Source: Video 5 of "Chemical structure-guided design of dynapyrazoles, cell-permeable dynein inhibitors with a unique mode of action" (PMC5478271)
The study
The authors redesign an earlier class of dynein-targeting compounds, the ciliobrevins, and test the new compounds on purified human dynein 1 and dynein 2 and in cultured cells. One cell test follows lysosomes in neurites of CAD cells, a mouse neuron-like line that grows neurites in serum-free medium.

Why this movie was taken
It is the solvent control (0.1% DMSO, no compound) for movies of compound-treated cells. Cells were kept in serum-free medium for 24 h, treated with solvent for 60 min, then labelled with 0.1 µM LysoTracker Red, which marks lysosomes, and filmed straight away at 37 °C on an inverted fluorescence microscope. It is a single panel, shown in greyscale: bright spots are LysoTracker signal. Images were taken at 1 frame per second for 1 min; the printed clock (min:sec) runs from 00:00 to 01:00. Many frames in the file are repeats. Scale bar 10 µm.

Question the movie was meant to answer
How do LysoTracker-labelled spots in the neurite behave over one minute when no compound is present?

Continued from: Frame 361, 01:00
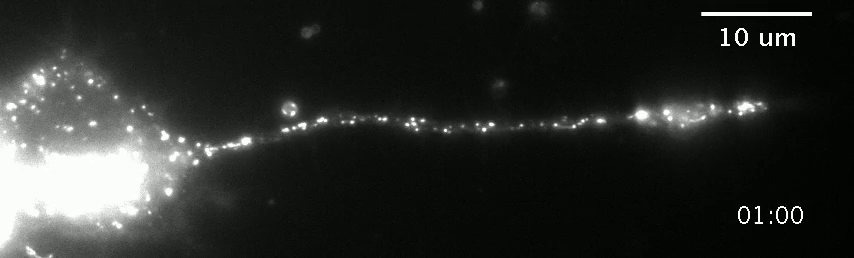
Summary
Lysosomes, and probably some late endosomes, fill this CAD cell's soma and neurite. In neurites generally, kinesins and dynein carry them along microtubules, while tethers and crowding restrain them. Here many stay nearly in place for the whole minute, but others make directed runs among them in both directions. Tipward, a small lysosome travels roughly 8 µm between 00:11 and 00:37, with a pause, passing several stationary organelles; another covers about 5 µm from 00:40 to 00:51. Soma-ward, one covers about 5.5 µm near the neurite base from 00:23 to 00:39, and shorter runs of 2–4 µm occur in the proximal shaft (00:06–00:12, 00:47–00:56) and beyond mid-shaft (00:42–01:00). Opposing movers meet and separate (00:25, 00:44, 00:51), so most mergers are contact or overlap. A distal lysosome moves 2.4 µm into the tip cluster by 00:47. Soma lysosomes make short runs of about 1 µm. Dynein probably drives many soma-ward runs and kinesin the tipward ones if plus ends point outward, but neither motors nor microtubule polarity were labelled.

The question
Without compound, the LysoTracker-labelled spots fall into two groups: those that jiggle in place, and those that run, pause and run again. I could follow at least ten soma-ward and nine tipward moves of 1 µm or more in this neurite, so neither direction clearly dominates; some may be successive runs of one organelle. Mean speeds were mostly 0.2–0.5 µm/s with bursts to about 0.9, comparable with directed lysosome motion in PC12 neurites (PMC8825987). None crossed the whole neurite. The spot pattern along the shaft changes accordingly: its correlation over 10 s is about 0.6 here, against 0.9 or more in the two treated-cell movies of the same paper. Those are single cells with different brightness, so this does not establish an effect. One cell, one-second sampling and overlapping spots leave some identities uncertain, and faster runs could be missed. The movie cannot set a population baseline or assign motion to dynein.

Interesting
1. Slow soma-ward creep. A large bright mid-shaft lysosome can be followed every second: it drifts about 2 µm soma-ward by 00:40, covers nearly 2 µm more from 00:46 to 00:58, then backs off slightly. It is one organelle; what slows it is not known. Drag, opposing kinesin or slow microtubule movement are possible. Labelling microtubules beside it and inhibiting dynein acutely would separate these.

2. Passing and reversal. Around 00:25 two mid-shaft lysosomes meet head-on. Matched by brightness, the dimmer continues and the brighter reverses, which would fit cargo carrying both motors, as in reconstituted vesicles that reverse without regulators (PMC10662051). Confidence is moderate because they overlap for two seconds. Two-colour photoactivated LAMP1 and faster imaging would settle identity.

3. Persistent distal clusters and possible tubules. The swelling and tip clusters remain although a lysosome joins the tip, so delivery, tethering or inefficient dynein loading could sustain them. A bowed strand in the distal shaft lasts the whole minute and may be a tubule or a row of organelles. Labelling EB3 and dynactin would test the first; super-resolution imaging with a membrane marker the second.

